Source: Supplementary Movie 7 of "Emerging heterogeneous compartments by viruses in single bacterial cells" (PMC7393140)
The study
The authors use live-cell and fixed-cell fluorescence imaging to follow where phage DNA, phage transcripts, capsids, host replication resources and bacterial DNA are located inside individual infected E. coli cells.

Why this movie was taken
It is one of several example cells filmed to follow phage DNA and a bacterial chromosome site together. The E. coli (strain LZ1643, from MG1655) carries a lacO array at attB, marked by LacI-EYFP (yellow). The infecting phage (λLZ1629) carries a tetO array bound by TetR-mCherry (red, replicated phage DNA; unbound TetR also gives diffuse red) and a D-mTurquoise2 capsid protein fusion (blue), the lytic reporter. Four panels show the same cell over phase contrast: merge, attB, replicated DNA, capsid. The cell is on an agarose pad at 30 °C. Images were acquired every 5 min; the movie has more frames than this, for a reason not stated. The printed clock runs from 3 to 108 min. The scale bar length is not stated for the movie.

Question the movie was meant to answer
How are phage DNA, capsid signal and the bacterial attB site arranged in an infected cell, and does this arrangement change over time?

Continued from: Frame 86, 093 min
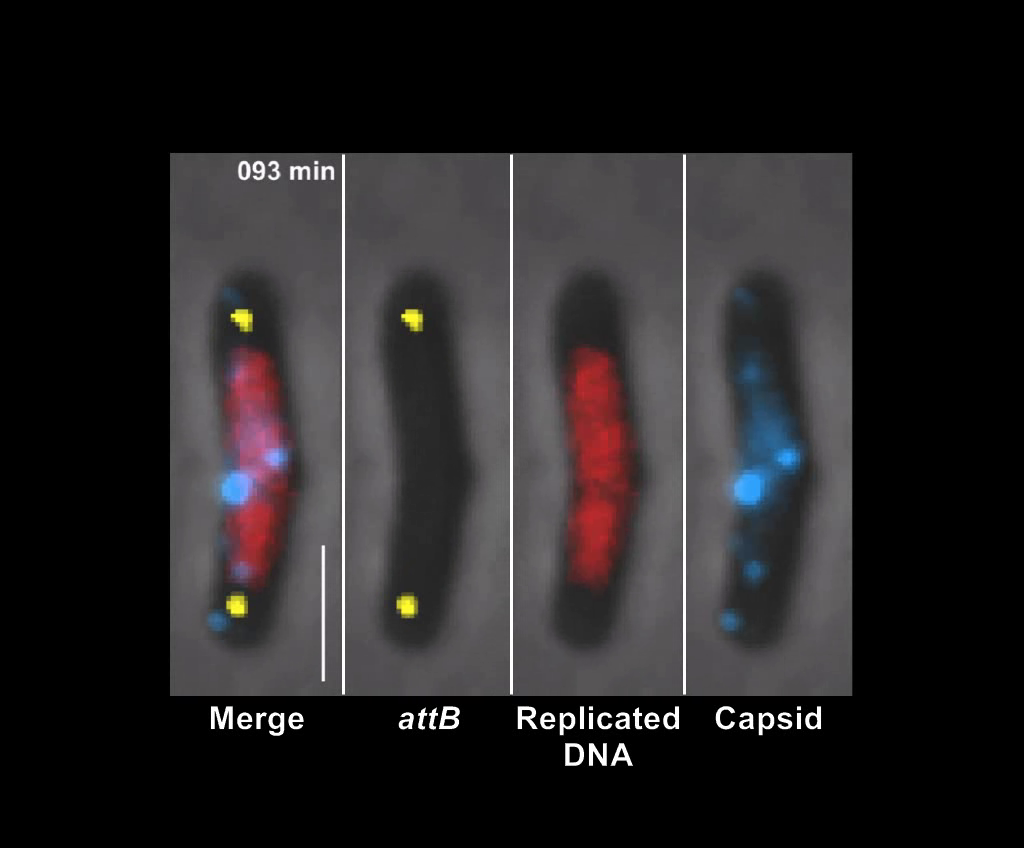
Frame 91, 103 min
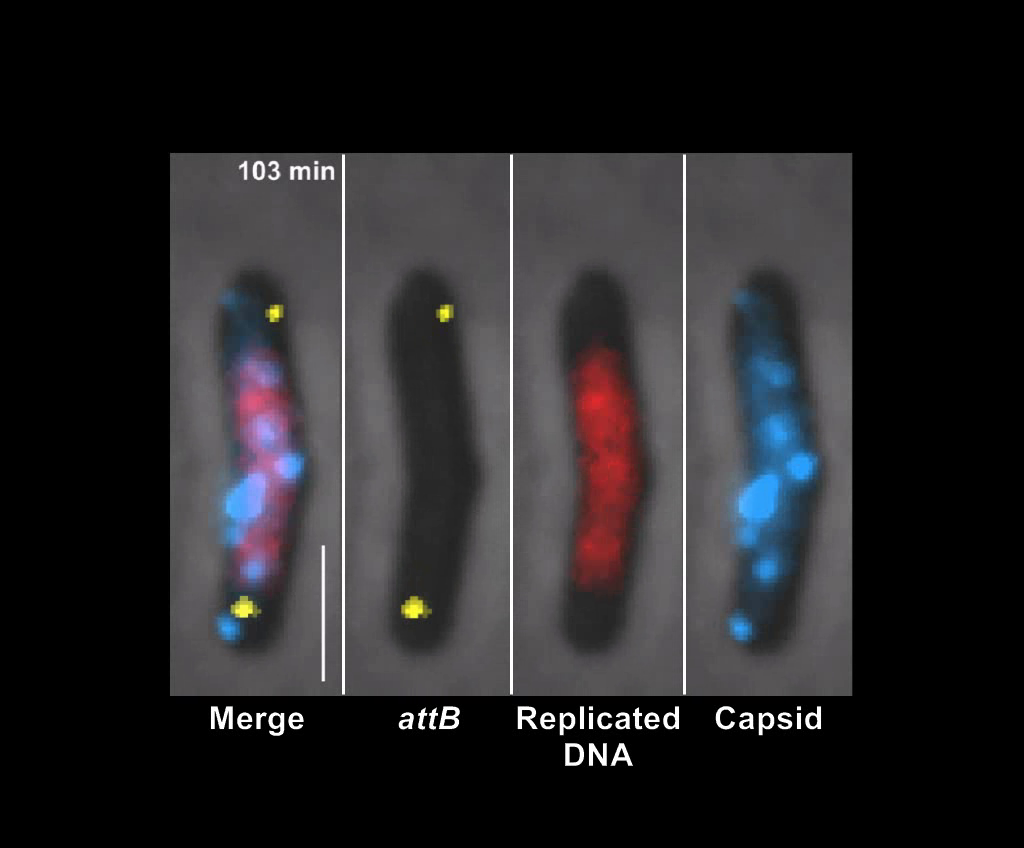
Late gene expression is still loading the phage DNA territory with capsid protein, increasingly as separate assemblies. The largest D-mTurquoise2 focus widens by 98 min and stretches obliquely from the cell's inner side into the pool. Diffuse signal spreads into the half that had little, and by 103 min distinct foci lie along nearly the whole pool. Existing foci brighten in place, suggesting local addition of new heads or D protein, though clustering of heads made elsewhere is possible.

The weak TetR-mCherry zone at midcell fills in by 98 min, so my suggestion of lasting DNA exclusion or packaging there loses support. Patchiness and milder dimming beside the largest focus at 103 min could still reflect packaging, bleaching or DNA rearrangement. The pool has stopped lengthening.

One attB site crosses to the cell's side; both remain beyond the pool. Capsid signal now also escapes the phage DNA territory: its share beyond the pool's ends more than doubles to about 14%, as faint diffuse signal reaches toward the poles and the spots near both poles brighten. Free D protein or scattered heads leaving the pool could do this. The cell remains intact.

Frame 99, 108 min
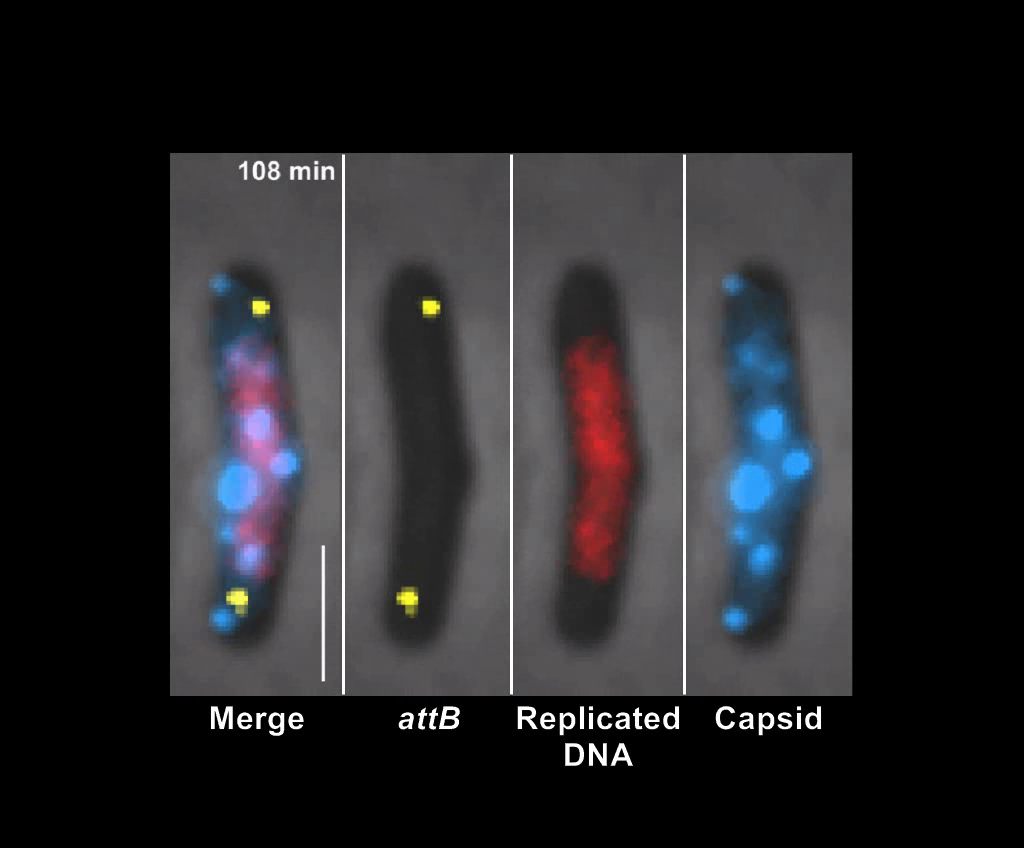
The cell stays in the lytic program, and capsid protein keeps accumulating, both in its large assemblies and diffusely through the rest of the cell. By 108 min the largest D-mTurquoise2 focus, oblique before, has rounded up at the inner side of midcell, while a focus inside the phage DNA pool brightens and enlarges. Continued D synthesis and clustering of heads could both do this. The number of separate foci does not fall, and one pole-side focus instead breaks into fainter patches, so assemblies also rearrange. Diffuse signal rises along the whole cell, including the polar cytoplasm beyond the attB sites, where free D or scattered heads must now be present; the spot at the far pole also brightens.

TetR-mCherry is now densest at midcell, beside the largest capsid focus, toward the outer bend, and its total hardly changes. The enlarging inner focus overlaps strong DNA signal, so general exclusion is unlikely and packaging remains unproven.

The cell and pool have stopped measurably lengthening over this interval. Both attB sites remain beyond the pool's ends with similar separation, so phage DNA and most capsid signal still occupy one central territory. No lysis is visible at this last clock time.

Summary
Lambda copies its DNA inside the host, then makes capsid protein in the lytic pathway. At 3 min this cell had two attB sites flanking midcell, mostly diffuse TetR-mCherry and no detectable capsid. By 13 min TetR-mCherry had gathered into a compact midcell cluster, the expected result when replicated tetO arrays draw in free TetR. The pool spread to about half the cell's length by 53 min and about 60% by 108 min, but never filled the poles. Limited TetR means its brightness cannot count genomes. The attB sites moved beyond its ends, and their separation grew about 3.6-fold while the cell lengthened about 1.4-fold, from 30% to 77% of cell length. Ordinary segregation alone is unlikely: in the study's growing, non-lytic cell of this strain, attB sites stayed within about 45% of cell length before it constricted. D-mTurquoise2 appeared at 73 min, about an hour after the compact DNA cluster, then formed several foci and finally also filled the cytoplasm diffusely. This indicates lytic late expression. Neither DNA packaging nor lysis was visible by 108 min.

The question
The movie answers clearly for this cell, within optical resolution. Phage DNA occupies one central territory, most capsid signal later appears within or beside it, and attB sites lie toward the poles. The arrangement develops over time: attB sites flank midcell at 3 min, sit at or just outside the pool's ends at 33 and 53 min, and remain beyond it at 83 and 108 min. Capsid signal forms a band across the pool at 83 min and foci along it at 108 min; by then about 15% lies beyond the pool's ends, as diffuse signal and spots near both poles. Displacement of host DNA by the pool is the best-supported cause. In the two other lytic cells filmed, attB sites were driven to one side of a pool, or together between two pools, so the direction follows where phage DNA grows. An earlier study also found attB moving poleward in lytic but not lysogenic or uninfected cells, and suggested blocked division, lack of host replication and reduced elongation as causes (PMC5300877). The answer stays partial: attB marks one locus, overlap is projected, loci sometimes outran the pool's edge, and few cells were compared.

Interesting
1. Only two resolved attB sites persist while the cell grows about 40%. Phage replication may divert host replication resources, but the count is weak evidence: the non-lytic cell showed a third focus only after growing about 1.9-fold. The infected cell does grow more slowly than that cell, which had lengthened about 1.6-fold by 51 min. Confidence is low. Test: count attB and origin foci alongside labelled replisomes, in infected cells and uninfected controls.

2. The cell never visibly constricts, although its attB sites separate widely and a slight midcell bend, already present at 3 min, becomes more pronounced. The non-lytic cell was constricting by 51 min. Kil blocks FtsZ ring assembly and acts during lytic growth (PMC3961180), so it is a good candidate. Phage DNA across midcell is not required, since a lytic cell with its phage pools toward the two ends did not constrict either, though host DNA lay between them. Test: image FtsZ and wall synthesis with wild-type and kil-mutant phage.

3. Large capsid foci lie at the cell margins, and spots near both poles brighten late, outside the phage DNA. They could be clustered heads excluded from DNA, or aggregated D protein. Adsorbed particles are less likely, since the spots brighten. Confidence is moderate for the pattern, low for the cause. Test: electron tomography of the same foci, and mutants blocked in head assembly or packaging.

